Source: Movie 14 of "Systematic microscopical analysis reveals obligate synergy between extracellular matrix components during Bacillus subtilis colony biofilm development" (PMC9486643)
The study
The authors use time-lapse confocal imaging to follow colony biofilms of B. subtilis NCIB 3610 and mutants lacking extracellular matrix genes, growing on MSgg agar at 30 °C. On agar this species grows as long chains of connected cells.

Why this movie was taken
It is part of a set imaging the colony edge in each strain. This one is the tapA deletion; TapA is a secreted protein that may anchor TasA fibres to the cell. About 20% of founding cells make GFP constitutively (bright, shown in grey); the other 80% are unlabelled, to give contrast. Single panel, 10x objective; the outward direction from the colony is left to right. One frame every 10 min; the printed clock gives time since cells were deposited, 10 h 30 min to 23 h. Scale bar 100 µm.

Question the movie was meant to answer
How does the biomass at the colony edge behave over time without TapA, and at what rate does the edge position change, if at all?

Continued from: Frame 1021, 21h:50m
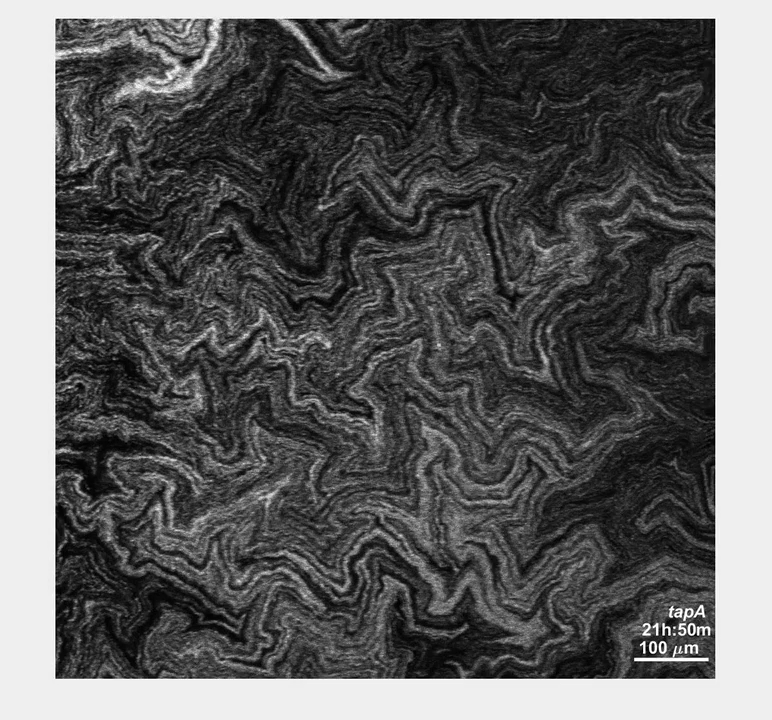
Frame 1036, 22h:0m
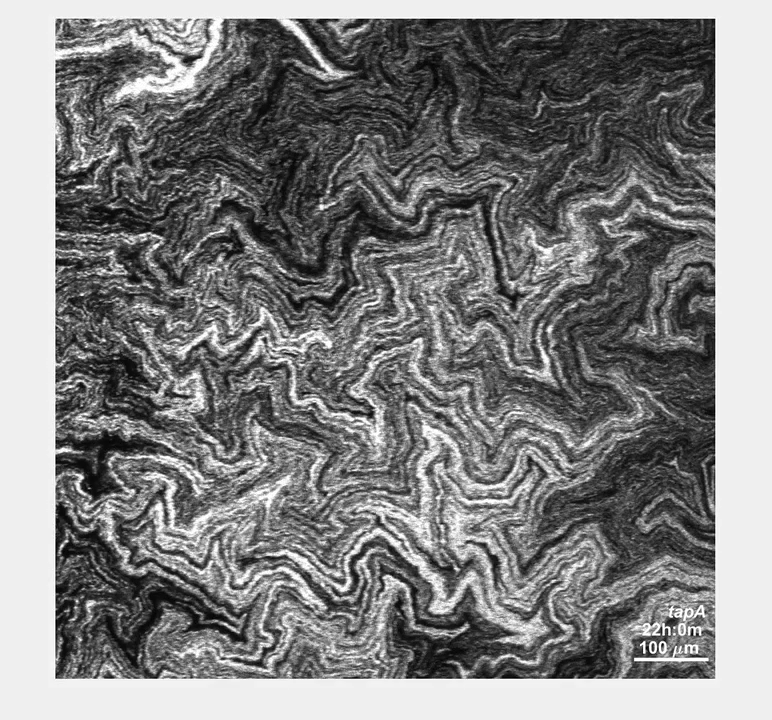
The tapA biomass behind the departed front stays locked in place, with no refolding over these 10 min. The chevrons, the deep hairpin and the outer arch with its kinked curl keep their angles and spacing, and neighbouring chains stay pressed together. Inner and outer chains shift outward together by about 1 µm, more than the recent creep would give, and a shared shift of this kind is probably drift rather than growth. This agrees with near-arrest along the agar but adds no independent test of it. Upward growth could still be missed.

GFP brightens strongly in the same strands across the field. New growth or GFP synthesis could hardly raise it this far in 10 min without any expansion, so a detection or excitation change remains the likeliest cause. Lineages that looked faint return unbroken, which again argues against widespread lysis and shows that the interior stays cohesive without TapA. The edge is still out of view, so its rate remains unknown.

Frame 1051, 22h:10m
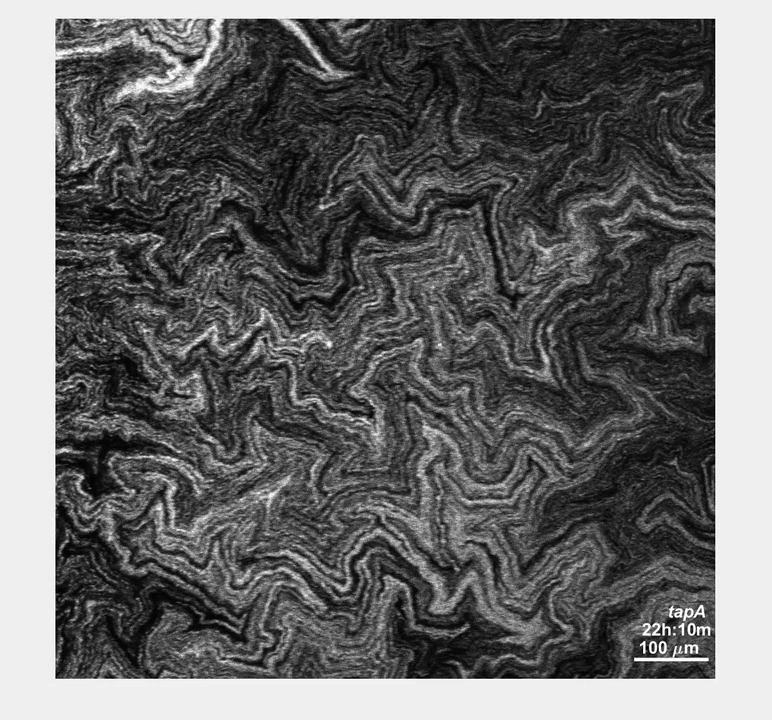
The tapA biomass behind the departed front stays locked in place, with no resolvable movement or refolding over these 10 min. The chevrons, the deep hairpin, the zigzagging lineages and the outer arch with its kinked curl all keep their positions and angles. At the last measured creep of about 0.02 µm/min, cells would move only a fraction of a micrometre, so this fits near-arrest along the agar without testing it further. Slow or upward growth could still be missed.

GFP dims across nearly all strands, reversing the last rise, yet each lineage stays continuous and pressed against its neighbours. Dilution by growth would need visible expansion and widespread lysis should leave breaks, so a detection or excitation change remains likeliest. One tiny point mid-field stands out from its dimmer surroundings, as it did at 21h:50m; it is probably a persistent bright cell or small cluster. The interior stays cohesive without TapA, and the edge's rate remains unseen.

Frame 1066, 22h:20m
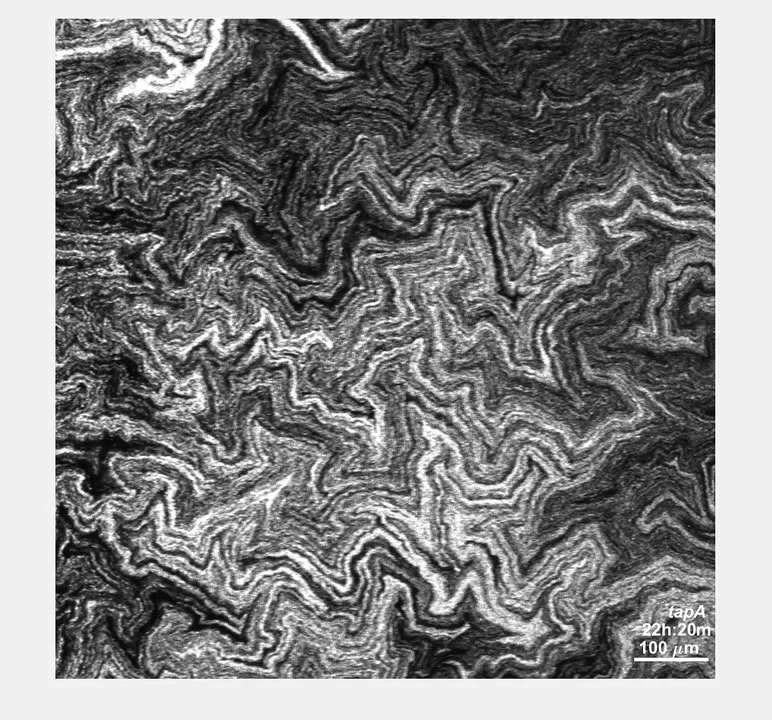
The tapA biomass behind the departed front stays locked in place, with no resolvable movement or refolding over these 10 min. The chevrons, the deep hairpin and the outer arch with its kinked curl keep their positions and angles, and neighbouring chains remain pressed together without new gaps. This is consistent with near-arrest along the agar, but the interval is too short to test it further, and slow or upward growth could be missed.

GFP rises again in the same strands, reversing the last dimming. Without any matching expansion, a detection or excitation change remains likelier than growth or new GFP synthesis, and the returning lineages are unbroken, which again argues against widespread lysis. The tiny mid-field point is still in its place. It is hard to see only because it sits at the display limit while its neighbours brighten toward it, so the bright cell or cluster persists. The interior stays cohesive without TapA; the edge's rate remains unseen.

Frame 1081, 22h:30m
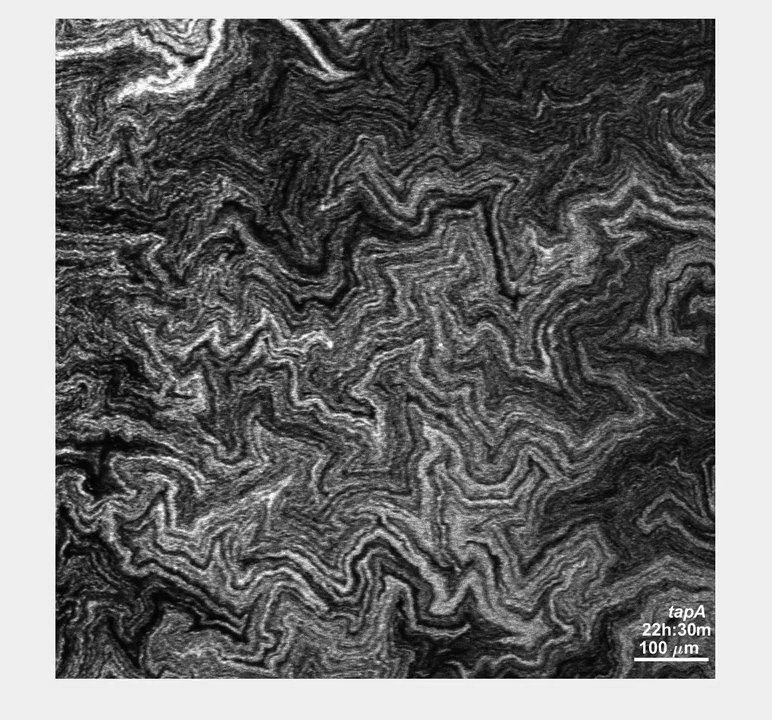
The tapA biomass behind the departed front stays locked in place, with no resolvable refolding in these 10 min and at most about 1 µm of shared shift. The chevrons, the deep hairpin and the outer arch keep their positions, and neighbouring chains remain pressed together, so the interior is still cohesive without TapA. Slow or upward growth could be missed.

GFP dims again across nearly all strands while the lineages stay continuous, so neither dilution by growth nor lysis explains it well. The tiny mid-field point stands out again as its surroundings dim. It was at the display limit in the brighter frame, so its apparent return says nothing about focus; it is probably one persistent bright cell or small cluster. All strands dim by a similar factor and stay just as sharp, which favours a detection or excitation change. The edge is still out of view, and its rate remains unknown.

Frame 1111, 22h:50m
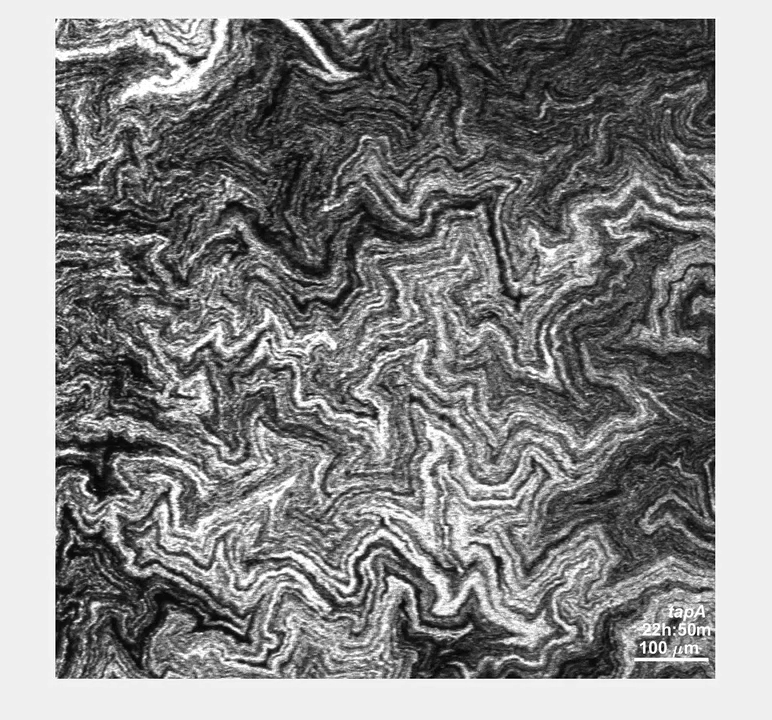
The tapA biomass behind the departed front remains nearly arrested along the agar. The chevrons, the deep hairpin and the outer arch keep their shapes and spacing, and neighbouring chains stay pressed together, so the interior is still cohesive without TapA. Inner and outer chains shift outward together by about 3 to 5 µm, nearly all of it in the first 10 min and with about 1 µm sideways as well. Elongating chains should instead produce a gradient and new folds, so this jump is probably stage drift. My late creep estimates, only a few micrometres, are therefore best read as upper limits.

GFP rises slightly, then more strongly, in the same strands without any matching expansion, so growth or lysis explains it poorly. The tiny mid-field point keeps its place among its neighbours and loses contrast only because it is at the display limit, so it does not support a focus shift; a detection or excitation change fits better. Upward growth could be missed, and the edge's rate remains unseen.

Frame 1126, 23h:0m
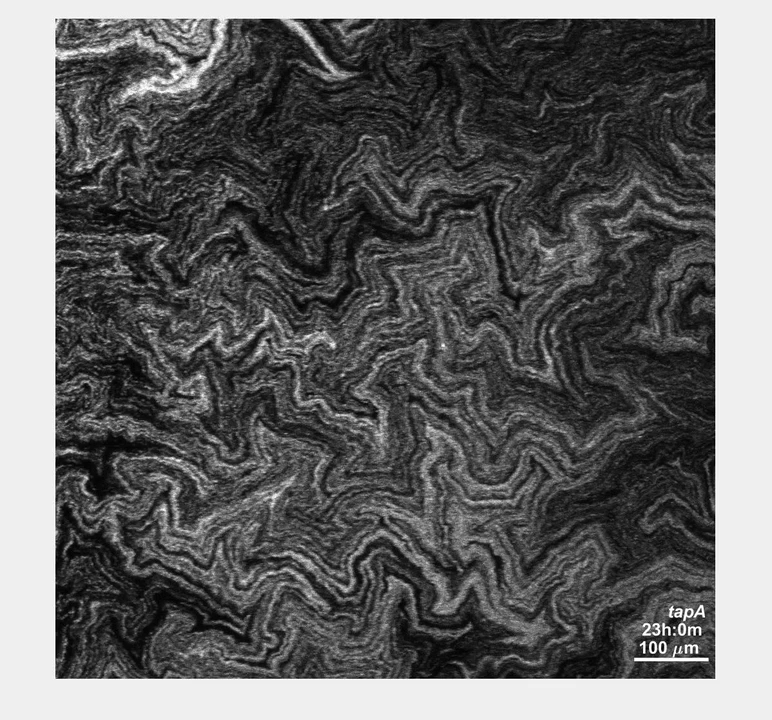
The tapA biomass behind the departed front stays locked along the agar to 23 h. The chevrons, the deep hairpin and the outer arch with its curl keep their positions and angles, and neighbouring chains remain pressed together.

GFP dims again in nearly all strands while the lineages stay continuous, so neither dilution by growth nor lysis fits. The tiny mid-field point stands out as its neighbours dim; it is probably a persistent bright cell, hidden in brighter frames only by the display limit. Beneath the flicker, the brightest frames have gained about 30 to 40% since 19h:30m although the chains hardly moved. GFP accumulation or upward growth could do this, but slow detection drift cannot be excluded.

Overall, the edge advanced at about 3.0 to 3.5 µm/min until it left view near 14h:40m to 14h:50m, with no stall or retreat, and the biomass behind it then slowed to near-arrest while staying cohesive. TapA is therefore not required for this early spreading, but whether the edge later slowed, or how it compares with wild type, cannot be judged here.

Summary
Without TapA, *B. subtilis* still grows as connected chains that spread as a cohesive, folded sheet. At 10h:30m, GFP-labelled lineages form looped lobes at the margin, with bare agar ahead. The front then crosses the field at 3.0–3.5 µm/min until roughly 14h:40m–14h:50m. Outward speed increases toward the margin, so the outer biomass stretches as it moves. Chain elongation probably supplies much of the push, though osmotic swelling could contribute.

Behind the front, chains slow at every fixed place while the edge is still advancing: about 150 µm into the field, speed falls from 1.8 to 0.55 µm/min between 12h:10m and 13h:50m. Until about 18h:30m, rounded bends sharpen into chevrons and hairpins; in other chaining *B. subtilis*, friction with the agar localises such buckling (PMC6533293). By 19h:20m most of the region is nearly arrested. From 20h:10m to 23h the innermost chains still shift about 13 µm outward but the outer side only about 4 µm, 3–4 µm of it one shared jump that is probably stage drift. The rest shortens the region by about 1%, perhaps gentle compression. Outer curls remodel until about 21h:50m. Nutrient shortage or crowding may limit growth. GFP flicker scales the whole field together, so it is probably a detection change. Beneath it GFP rises slowly, which could reflect accumulation or upward growth.

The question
The movie answers partly. The margin advances at about 3.5 µm/min until 12h:10m and 3.1–3.2 µm/min afterwards, about 190–210 µm/h, with no resolved pause or retreat and at most a slight slowing. Its leading part moves from about 110 µm into the field at 10h:30m to 440 µm at 12h:10m and 770 µm at 13h:50m, then leaves at 14h:40m–14h:50m. TapA is therefore not required for this early spreading. Later frames show only biomass behind the edge slowing and staying cohesive, so they cannot show whether the front later slowed, stopped or retreated. One field without wild type cannot reveal a quantitative TapA effect.

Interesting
1. Expansion seems confined to a band that travels with the front: chains about 275 µm behind the margin move at roughly half its speed, both early and late. Nutrient access could set this width. I am fairly confident of the band, less of the cause. Tracking cells across the front, with a growth reporter and varied nutrients, would test this.

2. Folds are somewhat finer toward the colony interior than on the outer side (18h:30m–23h), although the difference shrinks as outer chains keep crumpling. Older biomass may have accumulated more compression, or stiffness, thickness or friction may differ. I am moderately sure of the pattern. Measuring fold spacing against local age, with height-resolved imaging and varied agar stiffness, would separate these.

3. Neighbouring lineages stay aligned through heavy folding, without widening gaps. Exopolysaccharide, residual TasA or simple crowding may hold them together; in sliding colonies, chain bundles need exopolysaccharide whereas TasA seems only to tune them (PMC4403855). I am confident of the alignment, unsure of the cause. Comparing tapA, tasA, eps and double mutants, then shearing the sheet, would test adhesion directly.

